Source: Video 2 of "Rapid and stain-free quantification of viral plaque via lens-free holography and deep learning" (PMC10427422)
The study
The authors build a compact lens-free holographic imager that sits in an incubator and repeatedly scans well plates of unstained Vero E6 (African green monkey kidney) cell monolayers under agarose, and test whether a neural network can find viral plaques in the time-lapse images.

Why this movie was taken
It illustrates an image-processing step. The sensor is carried by a low-cost mechanical stage of limited accuracy, and successive scans are aligned in two steps: a coarse whole-field correlation, then a fine local elastic registration. Left panel: before registration. Right panel: after registration. The paper describes registering grey-scale phase images reconstructed from holograms; there is no stain or fluorescent marker. A clock in hours is printed at the top left of each panel; it reads 14 h in both the first and last usable frames, so the sequence may loop (unsure). Scans were 1 h or 2 h apart depending on the virus. The virus, if any, in this field is not stated, and no scale bar is shown.

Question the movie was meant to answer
How does the position of image features over time compare between the unregistered and registered sequences?

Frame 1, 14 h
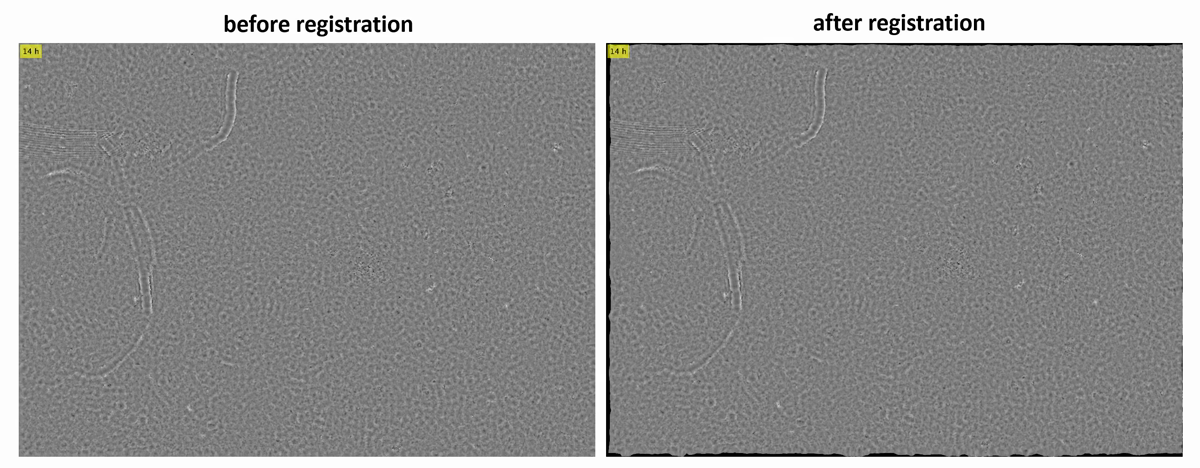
The Vero cells appear to form a continuous living sheet at 14 h, with no obvious plaque. A fine, fairly even mottling covers most of the field, as expected if attached cells delay light by their thickness and refractive index, although coherent speckle may add to it and single cell borders cannot be resolved.

In plaque assays generally, a virus enters a cell, replicates and kills it. The overlay restricts released virus mainly to nearby cells, so foci of cell death grow as the cycle repeats [PMC8310316]. Dying cells can round up, detach or lyse, changing the optical phase before any stain could reveal a hole. Whether this field is infected is not stated.

A small, dark-dotted patch of sharper grain in mid-field, a fainter, similar cluster between the short and hooked scratches, and scattered bright specks interrupt the sheet; the patches could be rounded or dying cells, uneven growth or debris, and one time point cannot separate these. The long, paired curved lines far exceed the texture's grain, so they are probably scratches or defects in the plastic or gel rather than cells, and useful landmarks.

The test is whether each patch of cells can be followed across scans despite stage error. Both panels show the same monolayer; the ragged empty margins after registration reflect realignment, not cell loss.

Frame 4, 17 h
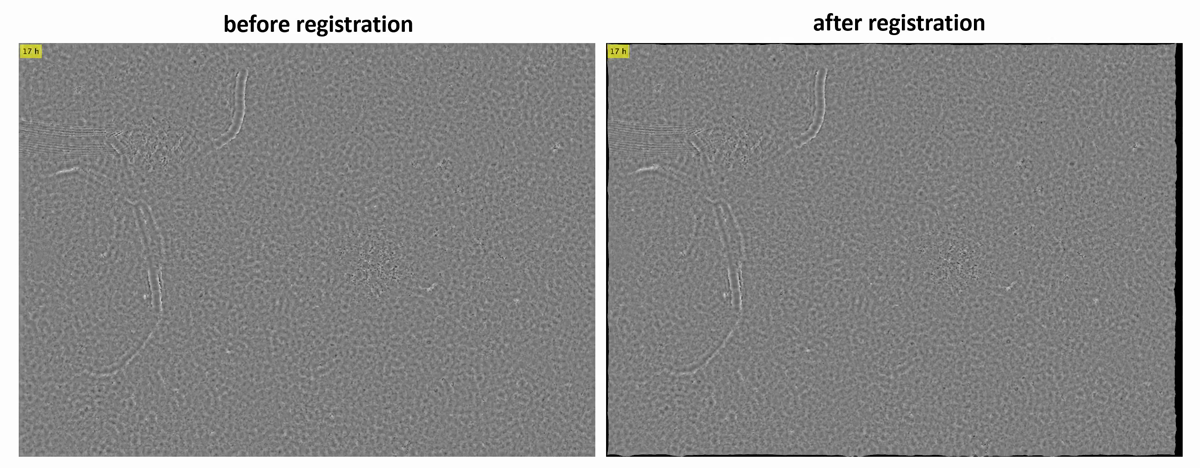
The small patch in mid-field has become a broader area of sharp, high-contrast, dark-dotted grain, roughly three times its area at 14 h, so the Vero cells there are probably rounding up and loosening from their neighbours. The fainter patch beside the upper scratches has also spread and become clearer. The clock skips 15 and 16 h here, so this is three hours of change rather than one. Expansion around existing foci, with the surrounding sheet keeping its fine mottling, fits virus passing between neighbours under agarose and makes fixed debris a poor explanation. These would be early plaques: neither is a smooth cleared hole, so many cells or their remains are probably still in place. Local stress or uneven growth remains possible, since infection is not stated.

The scratches and one distant speck keep their arrangement, but the elongated speck beside the mid-field focus shifts and a speck low in the sheet disappears, as loose cells or debris might. Before registration the landmarks shift together, as stage error would cause; afterwards the scratches hold position, while the patches still enlarge. Registration therefore isolates a change in the cells themselves. The new empty margin comes from realignment.

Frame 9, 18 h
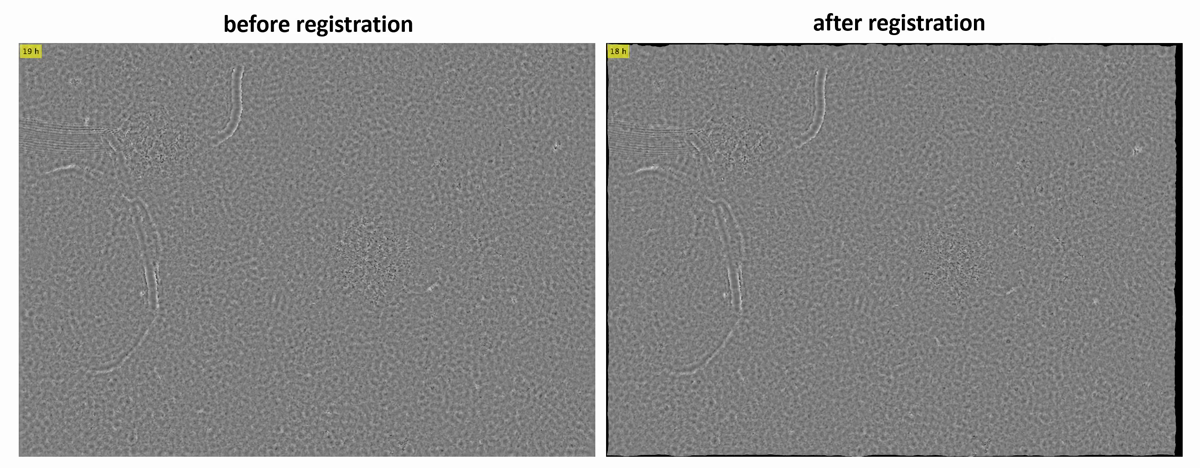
The Vero cells around both foci continue to lose their normal attached form. In the registered panel, between 17 h and 18 h, both patches of sharp, high-contrast grain widen by a similar proportion, about a third to a half in area. In the upper focus beside the scratches the grain also becomes stronger at the centre, whereas the mid-field centre was already at full contrast and grows only at its rim. The unregistered panel already reads 19 h, and there both foci look broader still, so the two panels no longer show the same moment.

Two foci growing while the cells between them keep their fine mottling fits separate founder infections better than stress across the whole well. If this is virus, the newly altered rim cells were probably infected hours earlier, because cell damage generally lags entry; the invisible infection front would then lie further out. Neither focus has cleared to a smooth hole.

The scratches shift slightly before registration but stay put after it, so the registered 17–18 h growth is not stage error.

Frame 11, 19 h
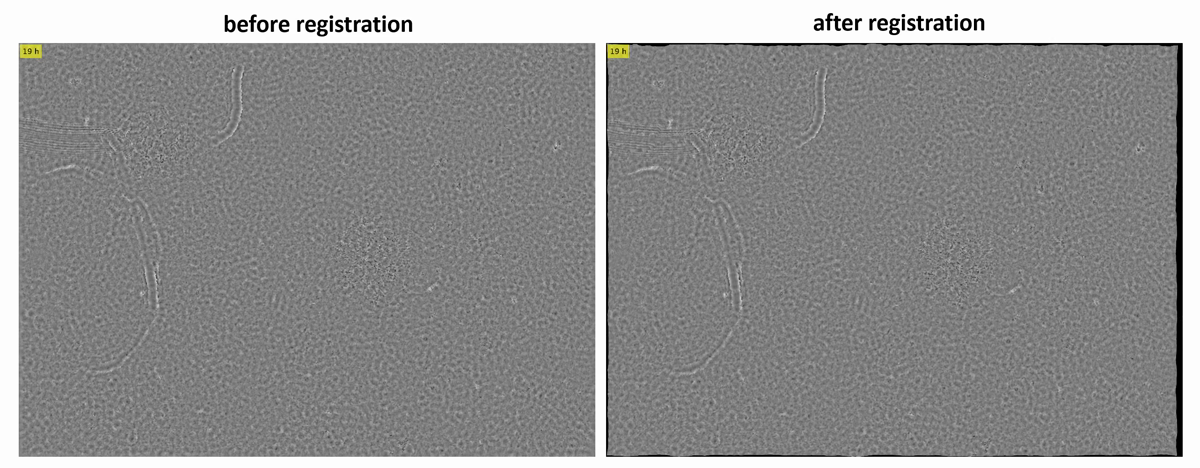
The mid-field focus spreads the faster this hour: between the registered 18 h and 19 h scans, sharp, high-contrast grain replaces fine mottling around most of its rim and its area grows by more than a third, while the upper focus gains perhaps a tenth. More Vero cells there have probably rounded up or begun to detach. In other cells, infection with several viruses raises the internal refractive-index gradient [PMC6249643], which would make the optical phase vary sharply over short distances as it does here. Neither centre has cleared, so dying cells or their remains probably still cover it. One uneven hour is too little to show that the two foci follow different rhythms.

The sheet between the foci keeps its even texture, so the damage remains local. A few small specks fade or change without seeding new patches, as drifting debris or loose cells might.

Both panels now show 19 h, and the foci have similar extent and shape in each. Elastic registration has therefore not visibly created or erased the lesions, while the scratches stay almost fixed across the registered scans.

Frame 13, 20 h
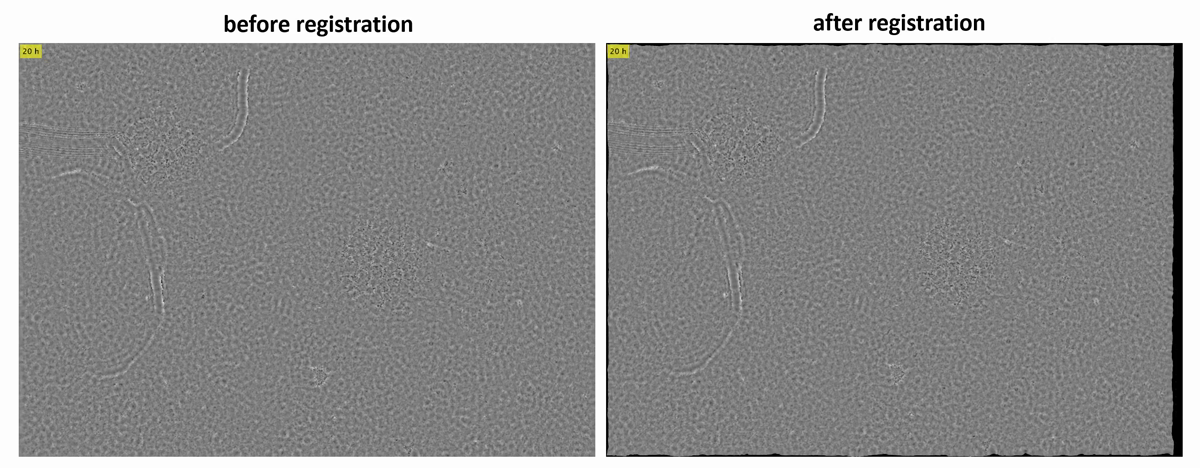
The Vero cells around both foci keep losing their attached form, and both lesions widen within the same hour. Sharp, high-contrast grain extends the upper focus by close to a third in area and reaches further toward the curved scratch, while the mid-field focus widens by about a fifth to a quarter. Steady cell-to-cell spread of a virus, sampled hourly, is probably enough to explain such small differences between the two. Neither centre has cleared, so rounded cells or remnants probably still lie there.

An irregular outlined object appears low in the sheet within one scan, without sharp grain around it. It is probably debris or a loose cell clump rather than a new plaque. The elongated bright speck beside the mid-field focus vanishes and another appears nearby; either it moved or one loose object replaced another.

The scratches jump together before registration but hold still afterwards, so lesion growth and these transient objects are real changes in the well.

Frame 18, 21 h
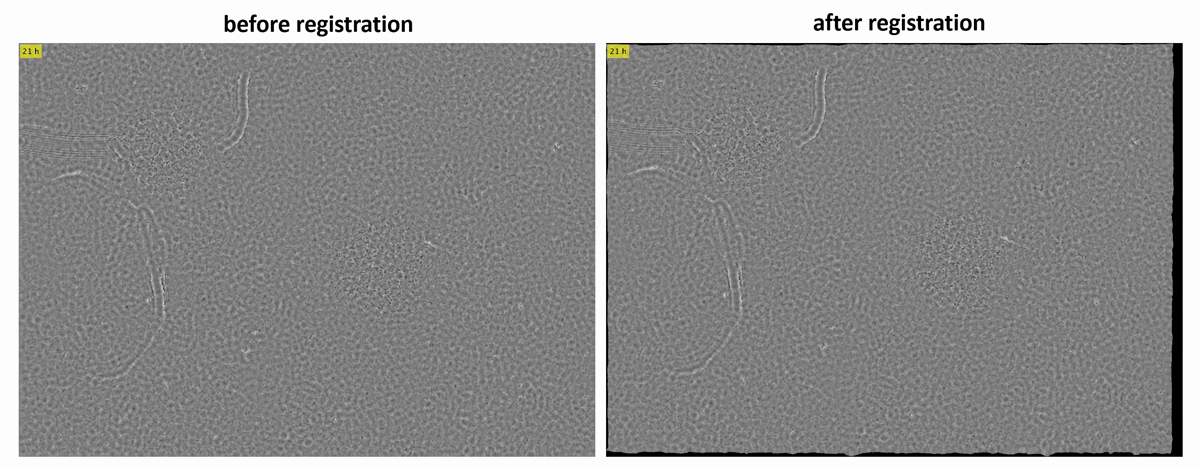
Both foci carry on as slowly spreading lesions, with the mid-field one gaining more ground this hour. Sharp, high-contrast grain pushes its rim outward, most strongly on the side of the elongated bright speck, which it nearly reaches, so another band of Vero cells has probably rounded up or loosened. The upper focus also gains at its edge, by roughly a seventh in area, mainly on its far side from the long paired lines. The texture in its interior is no rougher than an hour ago. If a virus is responsible, the visible change is therefore new cells failing at the rim; cells behind it seem to hold in an altered state rather than visibly breaking up further. Neither centre has cleared.

The irregular outlined object seen at 20 h is gone, leaving finely mottled sheet where it lay, which supports loose debris or a drifting clump over a new plaque. A small bright cluster appears elsewhere, but nothing shows they are the same object.

The scratches barely shift in either panel, so stage error was small between these scans and cannot explain the lesion growth.

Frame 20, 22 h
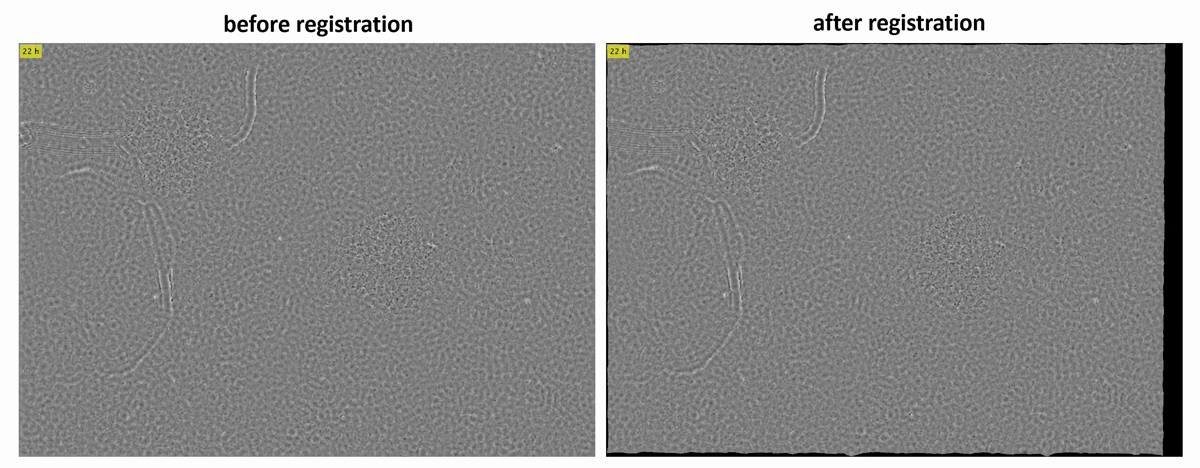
Both lesions keep taking in neighbouring Vero cells, each by a narrow band that adds about a sixth to its area this hour. Sharp grain has filled in along the mid-field rim and now meets the bright speck that lay just outside it; the upper focus widens by a similar step, chiefly on its outer and lower sides. Cells there have probably rounded up or loosened, as expected if virus passes locally between neighbours under the agarose. That two separate foci advance together fits a shared replication and spread rate. Neither centre has cleared, so damaged cells or their remains probably still cover the plastic.

The speck itself has lost its elongated tail and shifted slightly, and the small bright cluster low in the sheet has gone, leaving ordinary mottling. Both behave more like loose debris or detached cells than new infection sites, and no third focus has appeared.

The scratches and both lesions jump together before registration but the scratches hold still afterwards, so the small rim advance can be separated from a stage error about twice as large.

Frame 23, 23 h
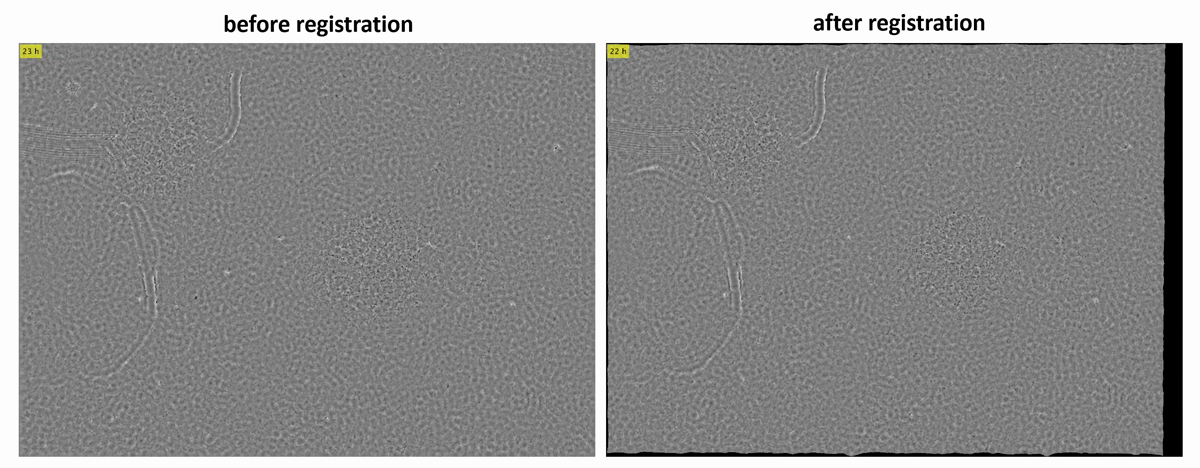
The Vero cells around both foci go on losing their attached form, and the upper lesion now advances a little faster than the mid-field one. In the unregistered 23 h scan, its sharp grain spreads outward mainly on the side toward the sheet's near edge and down toward the end of the long paired scratches, with little gain toward the hooked scratch. The mid-field lesion is also broader. If virus is responsible, rim cells infected hours earlier are probably now rounding up, and the uneven outline shows that neighbours on different sides fail at different times. Neither centre has cleared to a smooth hole.

The registered panel still shows 22 h and its cells are unchanged, so it cannot yet confirm this growth. The scratches and lesions shift together before registration, but the lesions widen relative to the scratches, which a shared stage shift would not explain.

Two small bright specks appear in finely mottled sheet outside the lesions; loose cells or debris are likelier than new plaques.

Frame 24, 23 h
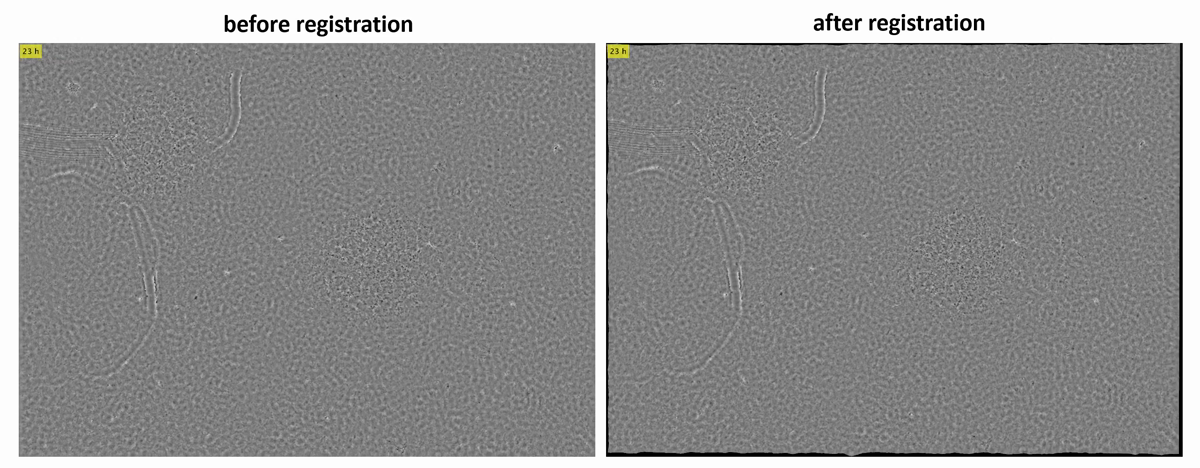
The registered panel now catches up to 23 h and confirms continued loss of attached Vero cells at both foci. Between its 22 h and 23 h scans, the upper lesion gains about a fifth in area, as much as in any recent hour, mostly on the sides away from the hooked scratch, as the unregistered scan had suggested. Sharp grain also fills in along parts of the mid-field rim, adding somewhat less. If a virus is responsible, a thin band of previously infected cells is probably rounding up at each edge. Neither centre has cleared, and the sheet between the foci keeps its fine mottling.

The bright speck beside the mid-field lesion now lies slightly farther from it, while another speck out in the sheet and the scratches hold position. This independent movement points to a loose cell or debris. The unregistered panel stays on the same 23 h scan, so it adds no new biology. The narrower empty margin reflects a smaller alignment shift, not regrowth.

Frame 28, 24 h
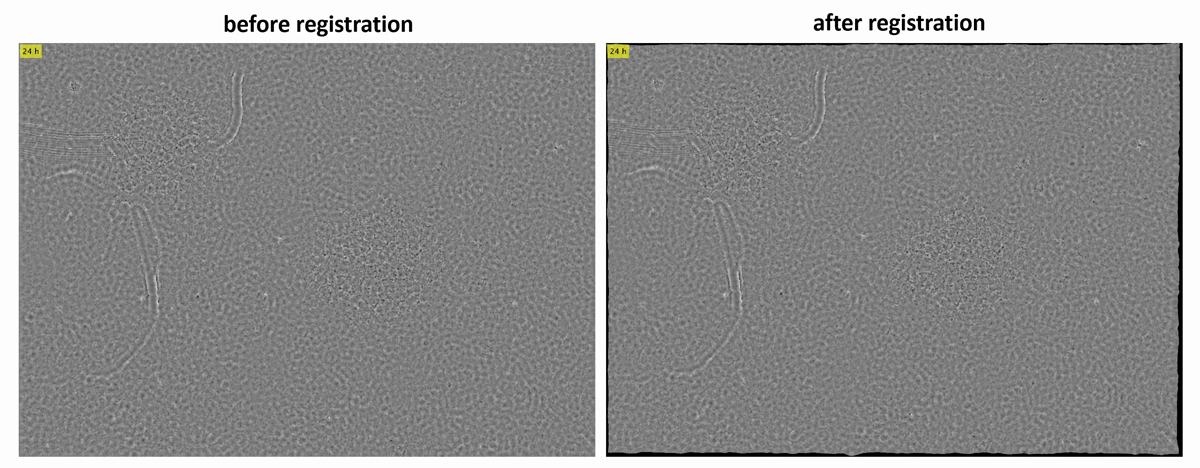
The mid-field lesion keeps recruiting Vero cells, now on more than one side. Between the registered 23 h and 24 h scans, sharp, high-contrast grain replaces fine mottling along the rim facing the long scratches and upper focus and, more patchily, on the opposite side. Cells there have probably rounded up or loosened. Gain on opposite sides fits virus passing to whichever neighbours adjoin the lesion. The upper focus gains less, about a tenth in area, and its altered texture now reaches the tip of the hooked scratch. Neither centre has cleared, and finely mottled sheet still separates the two.

The bright speck beside the mid-field lesion disappears as sharp grain spreads around its site, while a more distant speck holds position. It was probably a loose cell or debris that moved or broke up, though an altered cell absorbed into the lesion's texture is possible.

The scratches shift slightly before registration but hold still afterwards, so the two-sided widening is unlikely to be stage error.

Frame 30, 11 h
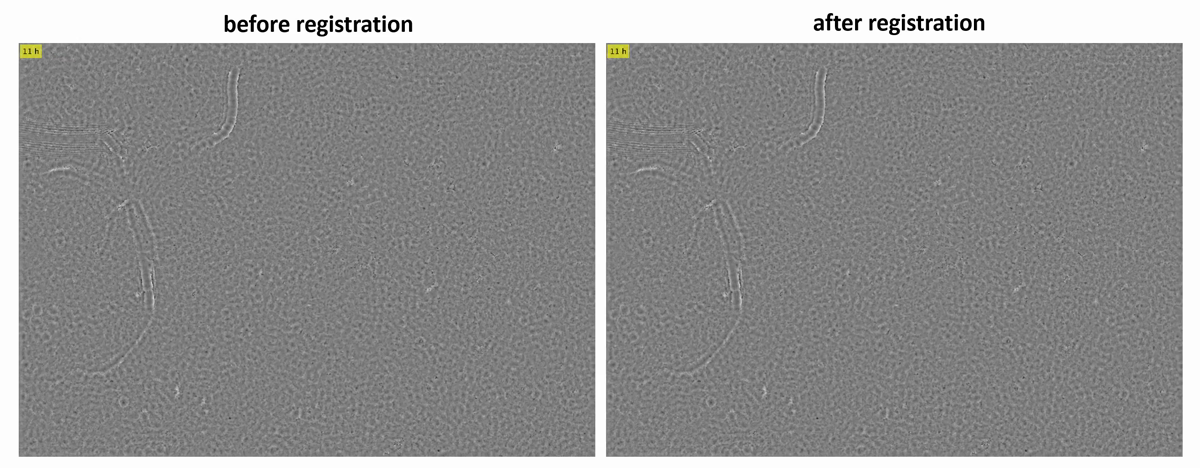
The Vero monolayer has not healed: the movie has looped back to 11 h, now the earliest scan seen. Both later lesion sites still carry mottling much like the sheet around them, with no clear patch of sharp grain; only a trace of extra contrast lies at the very centre of the mid-field site. Since both foci were already faintly present at 14 h, both become recognisable between 11 and 14 h. If virus is responsible, founder cells may already be infected here but barely damaged, since viral replication generally precedes rounding and detachment.

The scratches already cross or border the upper site while the texture there is still close to normal. That argues against the scratches themselves producing the sharp grain, although delayed damage to cells beside them remains possible; the mid-field lesion has no such neighbour.

After registration, the scratches and a distant speck lie almost where they did at 24 h, so the two states compare the same cell territory. The full borders in both panels suggest that 11 h is the alignment reference.

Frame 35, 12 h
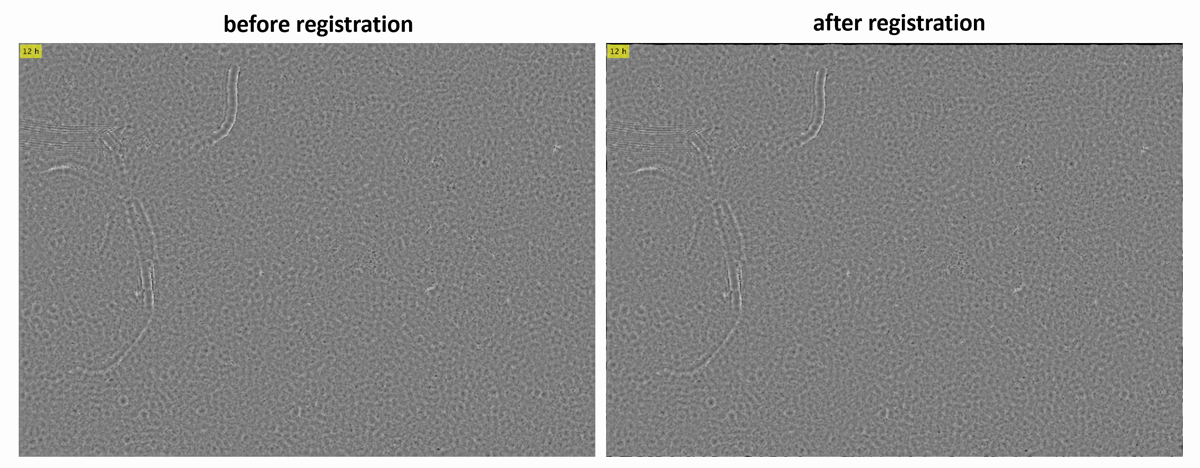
The first visible sign of the mid-field lesion is probably emerging. By 12 h a few sharp, dark grains have gathered where that lesion later spreads, so a small group of Vero cells may be starting to round up or loosen. Only a faint hint of this grain was present at 11 h, so its onset narrows to about 11 to 12 h. If this is a virus, the founder cell was probably infected hours earlier, and its first neighbours may now be failing with it. At this stage the patch is barely distinct from the surrounding mottling, and only its later growth makes it convincing. A still smaller cluster of irregular grain lies between the short and hooked scratches, but its gain over 11 h is no larger than the usual scan-to-scan variation.

A bright speck above the mid-field site and two low in the sheet disappear without leaving sharp grain, as loose cells or debris would. The scratches shift slightly before registration and hold still afterwards, so the new grain stays tied to one patch of cells.

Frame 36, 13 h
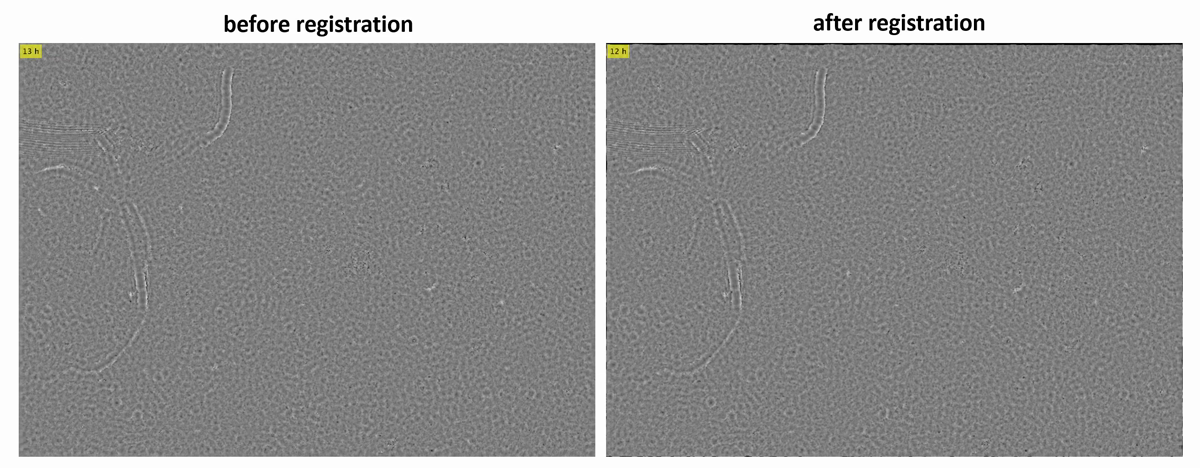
The Vero sheet changes little in this hour, with damage still confined to tiny patches. A few sharp, dark grains persist at the mid-field site, only slightly more distinct from the mottling than before. If a virus is responsible, infection may be advancing in cells that still look attached, with only a few near each founder now rounding up.

The small cluster of irregular grain between the short and hooked scratches is also still there at 13 h and looks slightly more distinct. The two foci may therefore have become visible within an hour or two of each other, although a surface defect could contribute at the upper site.

A bright speck between the long scratch and the mid-field site vanishes, and others appear near the scratches, leaving no grainy patch; loose cells or debris are likely. Only the unregistered panel has reached 13 h. Its scratches and upper grain shift together, as stage error would cause, so the registered scan must confirm any subtle growth.

